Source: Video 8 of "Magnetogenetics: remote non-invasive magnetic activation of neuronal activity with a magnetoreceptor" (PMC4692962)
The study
The authors express an iron-sulfur cluster assembly protein, Isca1 (pigeon homologue, which they call MAR), in cultured cells, neurons and Caenorhabditis elegans, and test whether an external magnetic field affects them.

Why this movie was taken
It belongs to the behaviour tests on transgenic worms. By its place in the text, the animal is from line zdEx22 (pmec-4::MAR; pmec-4::gfp; sur-5::mCherry), in which MAR is expressed under the mec-4 promoter in six touch receptor neurons (AVM, ALML/R, PVM, PLML/R). One worm is filmed on an NGM agar plate. Single grey panel, bright-field illumination; the fluorescent markers are not seen and no colour reports anything. An external magnetic field is applied during the recording; when, by which device and at what strength is not stated for this movie. Frame interval and scale are not given. No wild-type control is shown in the first or last frame.

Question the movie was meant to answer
Does the worm's posture or movement change when the magnetic field is applied, and if so how?

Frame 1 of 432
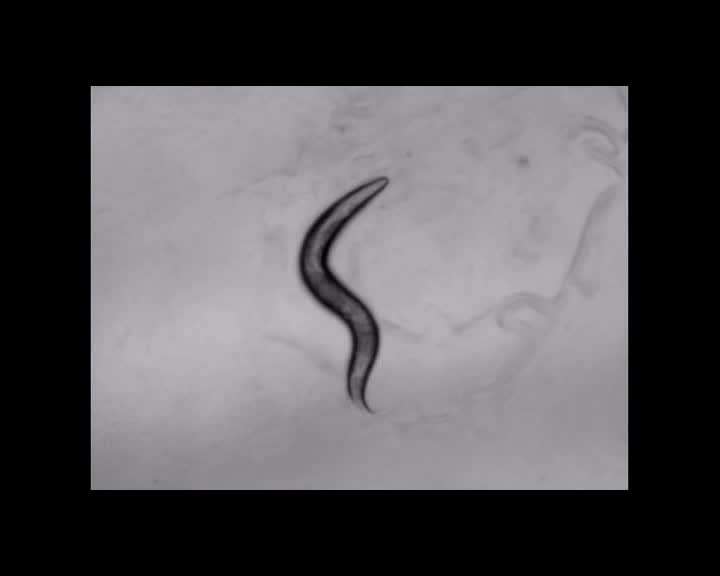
A single *C. elegans* lies on agar, its body held in the shallow S of an animal that crawls by passing dorsal and ventral bends along its length. Motor neurons contract body-wall muscle on one side while relaxing the other, and the pressurised, cuticle-covered body turns those bends into thrust. The blunt end is probably the head and the whip-like end the tail; the darker mid-body is most likely the granule-rich intestine.

The six touch receptor neurons, invisible here, run just beneath the cuticle. From other work, gentle touch opens their MEC-4 channels. ALM and AVM then favour reversal through the backward command interneurons, PLM favours forward movement, and PVM contributes little. MAR is expressed in these cells, so the experiment asks whether a magnetic field can stand in for touch. If it excited all six, the opposing drives would compete. In other work, light-driven stimulation of the head and tail touch neurons together mainly raised reversals [PMC8827482], so reversal is the leading prediction, with acceleration, a pause or an altered posture still possible.

For now the bends are smooth and moderate, with no coiling or sharp kink, so muscle tone looks normal. One frame cannot show whether the worm is moving, or which way, and the field's status is unknown. Faint curved grooves in the agar suggest earlier crawling. Spontaneous reversals and turns are common, so timing and a control will matter.

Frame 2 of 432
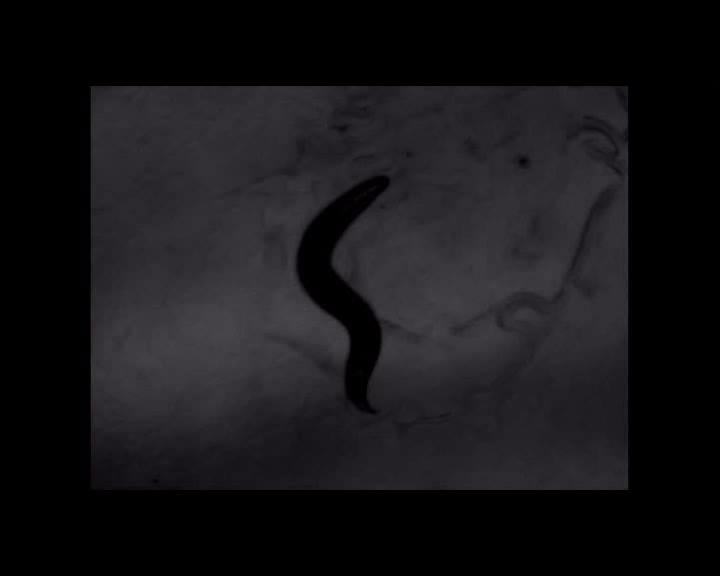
The worm has not visibly moved: the head, both body bends and the tail tip keep their places, so no bending wave has travelled along the body-wall muscle and no reversal has begun. One frame step is probably too short for a crawling wave to advance noticeably, so this stillness does not show that the animal has paused, or that the touch neurons have or have not fired.

The whole field has darkened, agar and worm together, which points to the lamp, the camera exposure or a video fade rather than a change in tissue; the body's slightly thicker, solid look comes from this and not from contraction. If the light itself really dropped, it could matter later, because *C. elegans* senses light, chiefly short wavelengths, through LITE-1. In other work, LITE-1 acts mainly in the AVG interneuron, but ALM and PLM touch neurons carry it too and add to light escape [PMC12135013], so light could reach the very cells that express MAR. A lighting change coinciding with the field would then be a second possible stimulus. Nothing here marks the field's onset.

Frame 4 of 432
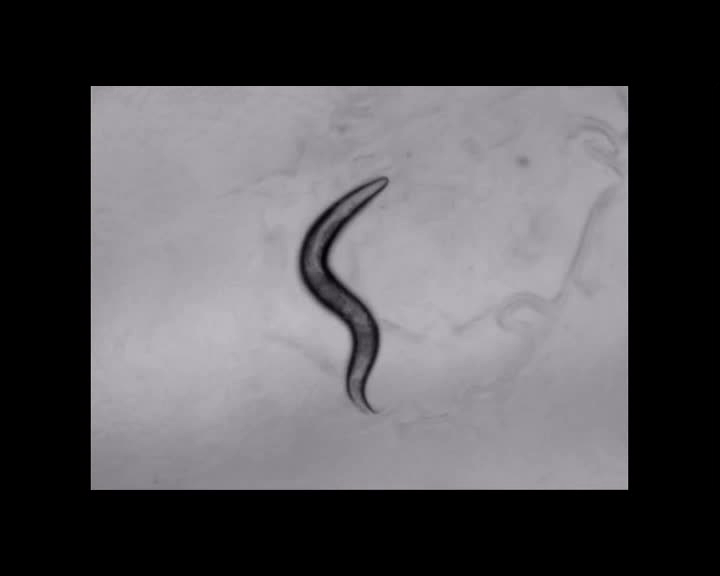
The worm is still holding the same S: head, both bends and tail tip stay in place through the dark frames and the return of brightness, so no bending wave has passed along the body-wall muscle and no reversal or change of posture has begun. The body looks slender again and its edges are crisp, which supports the earlier reading that the thickening came from exposure and not from contraction.

The darkness ended in a single step, so it was probably a camera, lamp or editing change. Even if the light at the plate really changed, the animal has not visibly responded yet; light avoidance in *C. elegans* typically takes seconds, probably longer than these few frames.

With detail restored, a clearer front part gives way to granular, darker tissue about two-fifths of the way back. The dark stretch fits intestine, but the clear part is probably too long to be pharynx alone unless this is a very young larva; it may include the front of the intestine or the gonad. The head and tail assignment therefore still rests mainly on the blunt and whip-like ends. This posture can serve as a short baseline, although it is not known whether the field is already on.

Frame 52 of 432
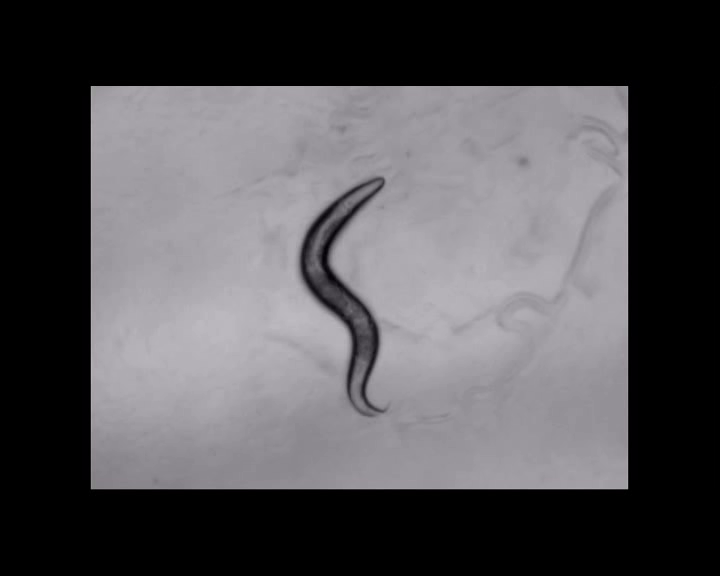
The worm makes one small backward shift early in the interval and then nearly stops. The head tip draws back and the tail tip slides out behind, hooking more tightly, while both mid-body bends stay almost where they were. Because one end retreats as the other advances, this is mostly the body slipping a few percent of its length back along its own curve, not shortening. The head then eases forward again to nearly its starting point, but the tail keeps its new hook, so the tail muscles have probably held a stronger one-sided contraction.

No full bending wave runs along the body, so this is at most an aborted reversal. ALM or AVM activity, acting through the backward command interneurons, could cause it, but touch-evoked reversals usually go further, and idle worms make such small movements spontaneously. With the field's timing unknown, it cannot be assigned to MAR. The long hold afterwards shows that the animal is now essentially paused, which the earlier frames were too close together to establish.

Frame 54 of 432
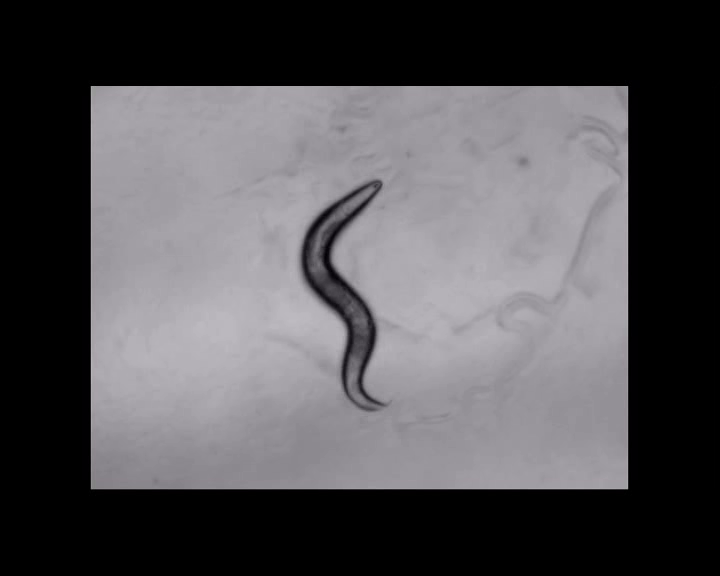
The pause breaks with a quick, small contraction: within two frame steps both ends of the worm draw toward its middle. The head tip pulls back, the tail hook rides forward, and the posterior body swings sideways while the front bend barely moves and the agar grooves stay put. This differs from the earlier slip, when one end advanced as the other retreated. Part of the change is a rearranged tail bend, but the body also seems slightly shorter along its curve, which would need dorsal and ventral body-wall muscles to contract together.

Firing of anterior and posterior touch neurons at once could give opposing commands and such a flinch, so this is a candidate response to the field. A spontaneous twitch would look similar, and so would the posterior contraction of the defecation cycle, which the intestine triggers without touch neurons; in that case the tail should soon relax and the head end contract. No travelling wave or full reversal is visible yet.

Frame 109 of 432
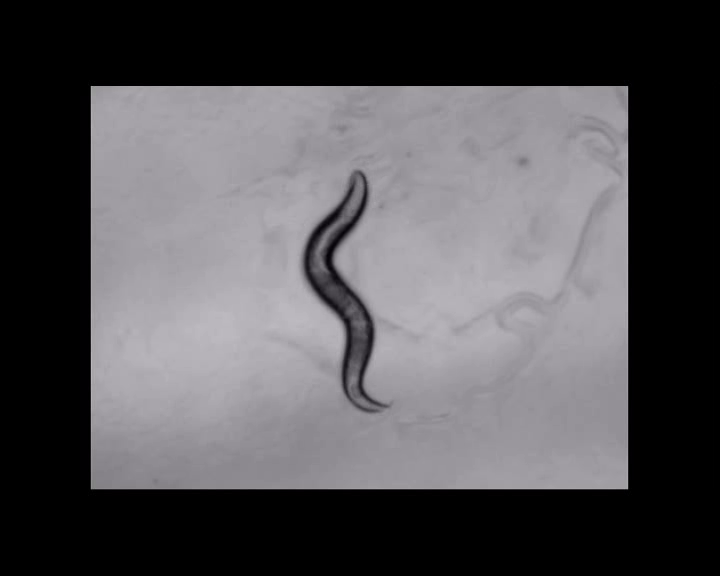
The worm first lets its bends creep headward by a further few percent of body length, with the tail hook lengthening behind, so the twitch runs on into a small backward shift. Then head swings dominate. The head bends into the concave side of the front bend until it hooks just past crosswise, reopens a little and holds. It then flips quickly to the opposite side and reaches forward, leaving a new counter-bend in the neck. Head and neck muscles, driven by motor neurons such as RMD and SMD, probably alternate here.

As the head reaches forward, the body bends run tailward by about a tenth of body length and the tail unhooks: a brief forward wave. By the end the bends have slipped part of the way back, the head has eased back and the hook has returned. The tissue has made almost no net travel.

Touch-evoked escape reversals normally suppress head swings, so this resembles searching or indecision more than a touch escape, although competing touch inputs remain possible. The body recovers part of its lost length while the tail keeps its hook and the later head retreat is mainly one-sided bending, so a defecation contraction gains no clear support. The field's timing is still unmarked.

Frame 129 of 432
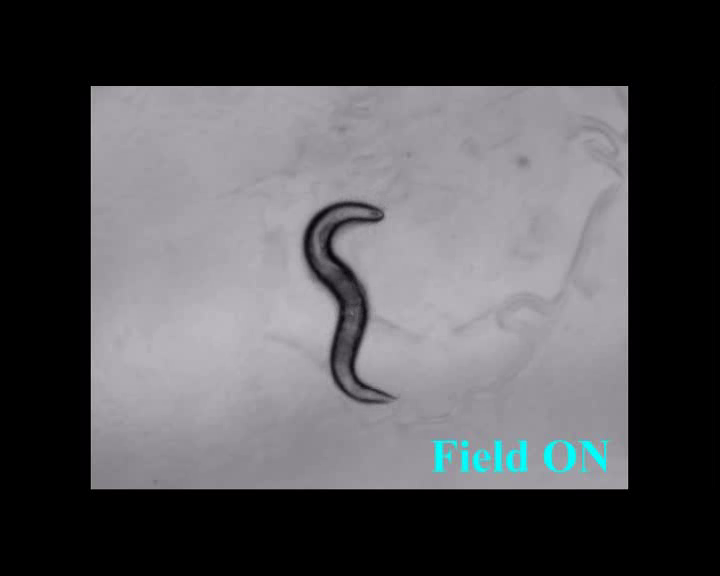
The worm begins a strong one-sided head bend and a headward shift of its body bends within a few frames of an on-screen "Field ON" label, the first marker of the field in this movie. As the label comes up its posture barely changes. About three frames later the head flicks briefly to one side, then reverses and sweeps into the concave side of the front bend until head and neck form a deep hook. Muscles along one side of the neck are probably contracting while the opposite side relaxes. From five to eight frames after the label the body bends start to move headward, and by the end they have shifted by roughly 7% of body length, with a longer stretch of tail extending behind the last bend. This may be the start of a backward wave.

AVM and ALM excitation driving backward command neurons would fit that start and its short delay, but no sustained reversal has appeared. Head swings of this kind, including a near-crosswise bend, and backward shifts of similar size preceded the label, so timing alone cannot assign this one to MAR. If the label marks true onset, the earlier slip and flinch were spontaneous baseline, not candidate field responses.

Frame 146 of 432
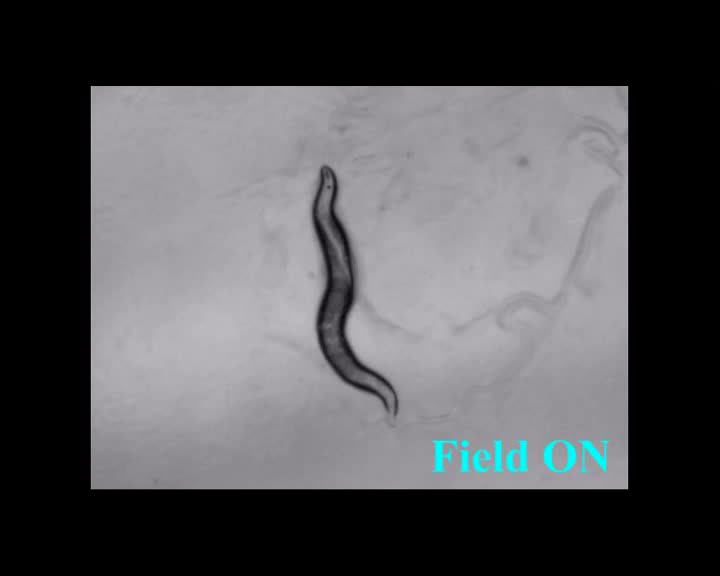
The worm now crawls backward, confirming the backward wave suspected in the last note. A new bend forms at the tail tip, and the posterior, mid-body and front bends all move headward. A pale mark in the mid-body shifts tailward by under a tenth of body length and passes from one bend into the opposite one, so a little over a quarter of a wave has crossed that tissue. The bends also move over the agar, so much of the wave slips instead of giving thrust. Slow at first, the movement speeds up near the end, when the head hook, already shortening, rapidly unfolds and leaves the head nearly in line with the body.

Probably the backward command interneurons, chiefly AVA, are driving A-type motor neurons in tail-to-head order. AVM and ALM excitation under the field could cause this, even against opposing PLM drive. It is the first clear backward wave here and follows "Field ON", but one spontaneous reversal would look the same.

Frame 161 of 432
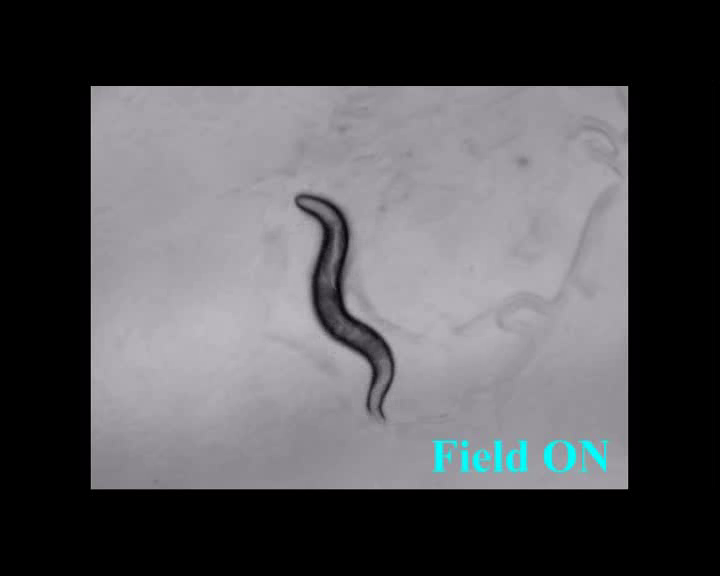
The worm keeps its backward wave going, but crawls very little. A new opposite bend forms at the tail tip, while the tail, mid-body and front bends all advance headward by roughly a quarter of a wave. The neck's old counter-bend disappears toward the head, and the front bend moves in behind it. The granular mid-body shifts only slightly tailward and the tail tip gains almost no ground, so most of the wave still slips instead of giving thrust.

The head turns crosswise early, holds briefly, curls into a short-lived hook and partly reopens. The crosswise turn fits the backward wave reaching the head; the quick hook probably adds separate neck-muscle activity. Escape reversals usually suppress such head movement, so this is not a clean touch-like response.

Continued tail-to-head order suggests that AVA and A-type motor neurons remain active. Competing PLM drive could weaken the reversal, but poor grip or a spontaneous reversal would also fit, and MAR involvement remains unproven.

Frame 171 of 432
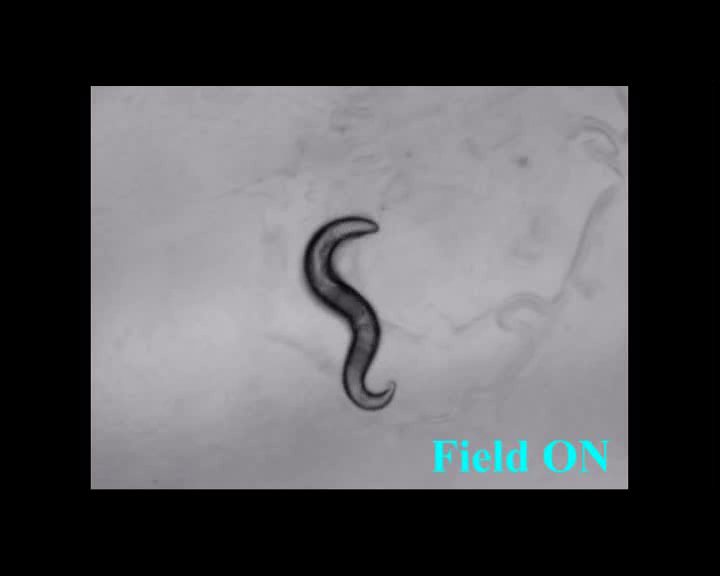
The worm's backward wave now runs off the front of the body, and the head is thrown into a deep bend on the opposite side. The old front bend is squeezed into the neck, shrinks to a small curl at the head and vanishes. The mid-body bend moves forward by nearly four-tenths of a wave to replace it, the quickest advance so far. The head straightens, then sweeps across rapidly, and head and neck end in one broad curve. Meanwhile the newest tail bend deepens steadily into a hook. The granular mid-body swings sideways but slides back only about a twentieth of body length, so thrust remains poor.

Tail-to-head order still fits A-type motor neurons driven by AVA. The late sweep is faster and deeper than the passing wave, so neck motor neurons such as SMD and RMD probably add to it. In other work, reversals often end in such a bend, sometimes leading to an omega turn. The head does not approach the tail here, so no omega turn has formed. Both touch-evoked and spontaneous reversals can end this way, so MAR involvement remains unproven.

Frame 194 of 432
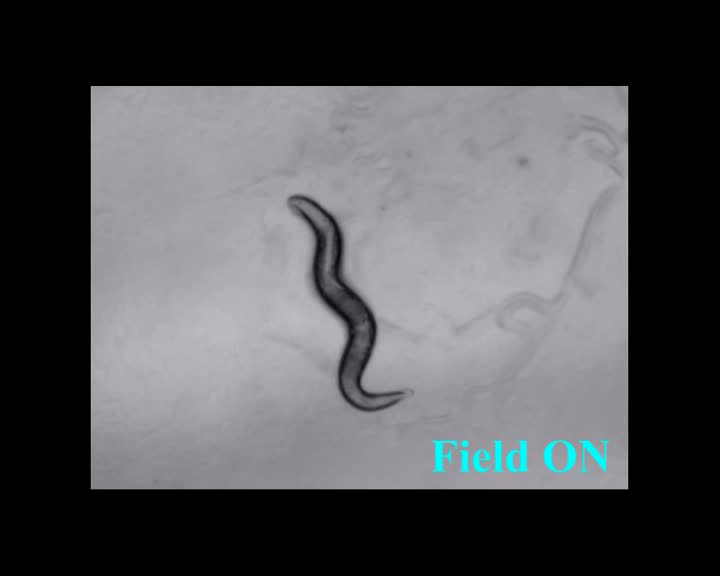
The worm's backward drive fades, and its head resumes large side-to-side swings. Head and neck first curl slowly deeper into the existing bend. The hook then reopens, and the head sweeps rapidly through straight to the opposite side, leaving a fresh counter-bend in the neck. Neck muscles on the two sides have probably swapped contraction and relaxation under RMD and SMD control.

Meanwhile the tail hook opens and the tip slides out behind the last bend. The middle and posterior bends barely advance, and the granular mid-body slips back only slightly. With no strong new tail bend, A-type motor neuron drive has probably weakened. The new neck bend could start a forward wave, but it has not passed into the body.

The hook reopens without the head reaching the tail, so the turn suspected earlier does not become an omega. A very similar slow curl and quick flip occurred before "Field ON", so this head movement is within the animal's own baseline and adds little support for MAR-driven touch neuron activity.

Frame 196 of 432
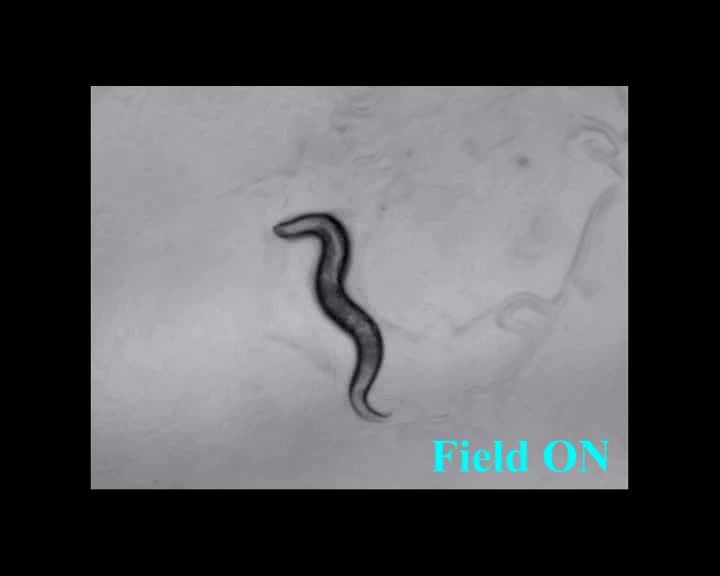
The worm switches to a forward wave, which the last note left only as a possibility. In two frame steps the mid-body, posterior and tail bends all advance tailward by nearly a tenth of body length, about a sixth of a wave. A pale mark in the granular mid-body, close to the top of the posterior bend before, now lies ahead of it and has moved slightly headward. The tail straightens as the last bend runs into it, leaving only a short hook at the tip. Meanwhile the head swings crosswise, deepening the neck bend that would feed the next part of the wave. Body length along the curve hardly changes, so this is bending, not a whole-body flinch.

Probably AVB and PVC now drive B-type motor neurons, replacing AVA and A-type drive. PLM excitation could favour this, but forward movement normally resumes after spontaneous reversals too. The tissue gains only about a third of what the wave advances, so slip remains large. This is a far larger jump than the two-frame flinch before "Field ON", but a skipped stretch of video is possible, so the speed itself does not implicate MAR.

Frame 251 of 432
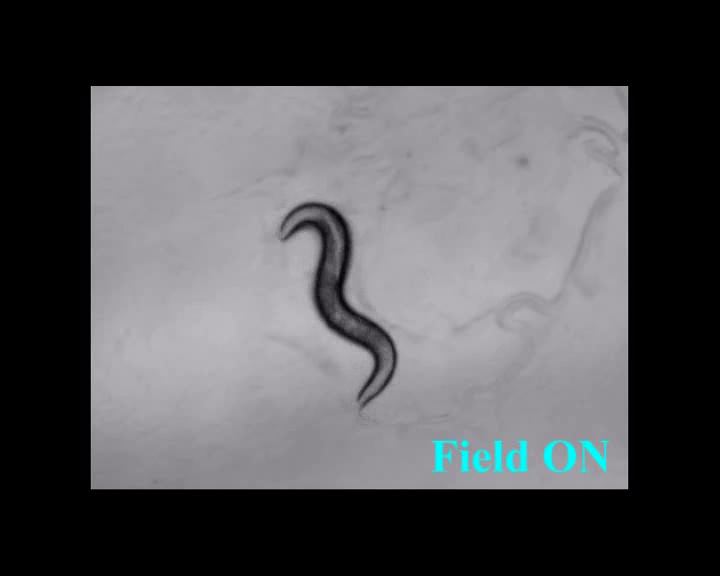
The worm switches direction repeatedly and gains almost no ground. The forward wave begun earlier first passes down the body: the head sweeps through to the opposite side, a new neck bend forms behind it, and the older bends run tailward while pale mid-body tissue moves slightly headward. The wave then reverses. The neck bend disappears into the head, the other bends shift headward by about a quarter of body length, a new tail bend forms, and the mid-body tissue slips back. Finally the bends begin to move tailward again, the tail straightens and the head curls into a deeper hook.

Probably the AVB/PVC forward circuit and the AVA-led backward circuit, which inhibit each other, take turns, with neither dominating for long. Excitation of both anterior and posterior touch neurons might produce such switching, although joint stimulation in other work mainly raised reversals [PMC8827482]; spontaneous dithering would look the same. Body waves are clearer since "Field ON" than in the earlier, nearly paused stretch, a suggestive change; one animal and a short baseline cannot tie it to MAR.

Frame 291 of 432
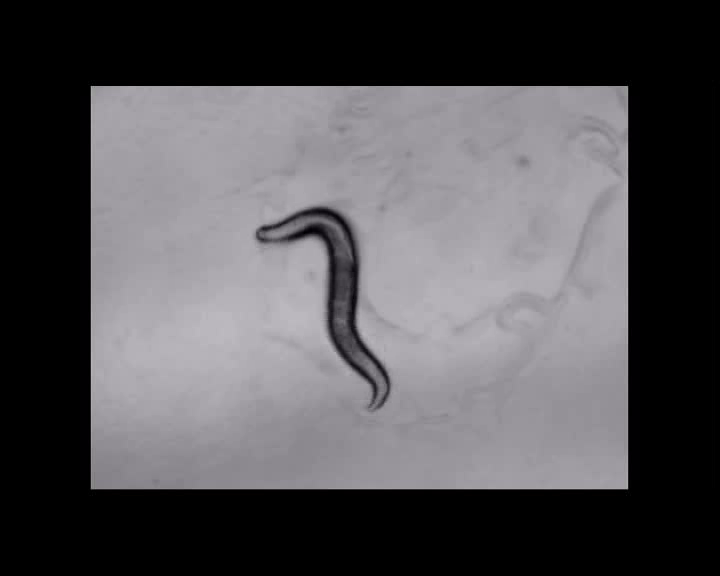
The worm goes through another forward-backward cycle and then starts forward again, around the time the "Field ON" label disappears. First the head hook opens and the head sweeps across to the other side, leaving a neck counter-bend, while the older bends run tailward. The bends then shift back headward, the counter-bend is lost and the head re-hooks, almost restoring the starting posture. Finally the head reaches out again, the tail bend runs off the body, and the posterior bend moves tailward as the mid-body straightens. The tissue gains little ground throughout.

This cycle fits B-type and A-type motor neuron drive alternating under the competing command circuits, with neck muscles swinging the head.

If the label's loss marks field removal, it does not trigger the last forward movement: the head and tail were already unbending while the label was still on. What follows is a test: if MAR-driven touch neuron excitation sustains the switching, it should subside, although lingering arousal could delay this.

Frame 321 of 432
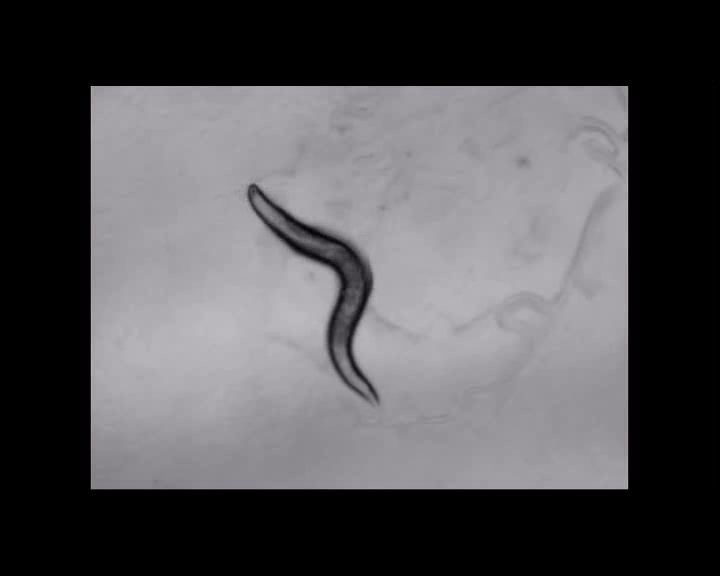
The worm carries its forward wave part-way down the body, then settles almost to a hold without reversing. Early on, the head flips quickly across to the opposite side, leaving a counter-bend in the neck. The old front bend moves tailward into the granular mid-body, the bend behind it shifts back, and the tail hook runs off the tip. Afterwards the head makes only small corrections while the neck straightens into a shallow curve. The mid-body mainly swings sideways and the tail tip gains little ground, so the head's advance is mostly unbending and thrust remains poor.

Neck muscles driven by RMD and SMD probably start this bend, and B-type motor neurons pass it back before their drive weakens. With "Field ON" gone, the absence of another reversal and the slowing fit fading touch neuron excitation. However, the quiet spell is barely longer than one phase of the earlier switching, and the worm also paused spontaneously before the label, so this is only weak support for MAR.

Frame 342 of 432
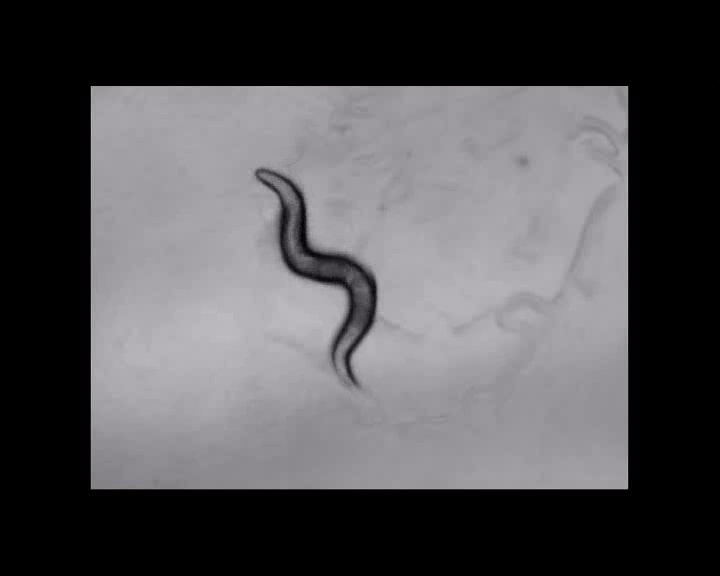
The worm breaks its brief hold with a forward wave that gains modest ground. The head flips to the opposite side, making a neck counter-bend, then straightens and almost holds. It finally sweeps back, leaving a second, opposite neck bend behind it. The first counter-bend meanwhile passes into the front body, the mid-body and posterior bends shift tailward, and the tail tip is drawn forward along the body's curve. The bends still move over the agar, so some of the wave slips, but less is wasted than before.

RMD and SMD neurons probably drive the alternating head bends, with B-type motor neurons under AVB passing them back.

No reversal appears, which still fits switching having subsided after "Field ON" disappeared. But renewed body waves weaken the last note's reading of the slowing as fading field excitation: waves clearly do not need the label on. Ordinary spontaneous forward crawling explains this equally well.

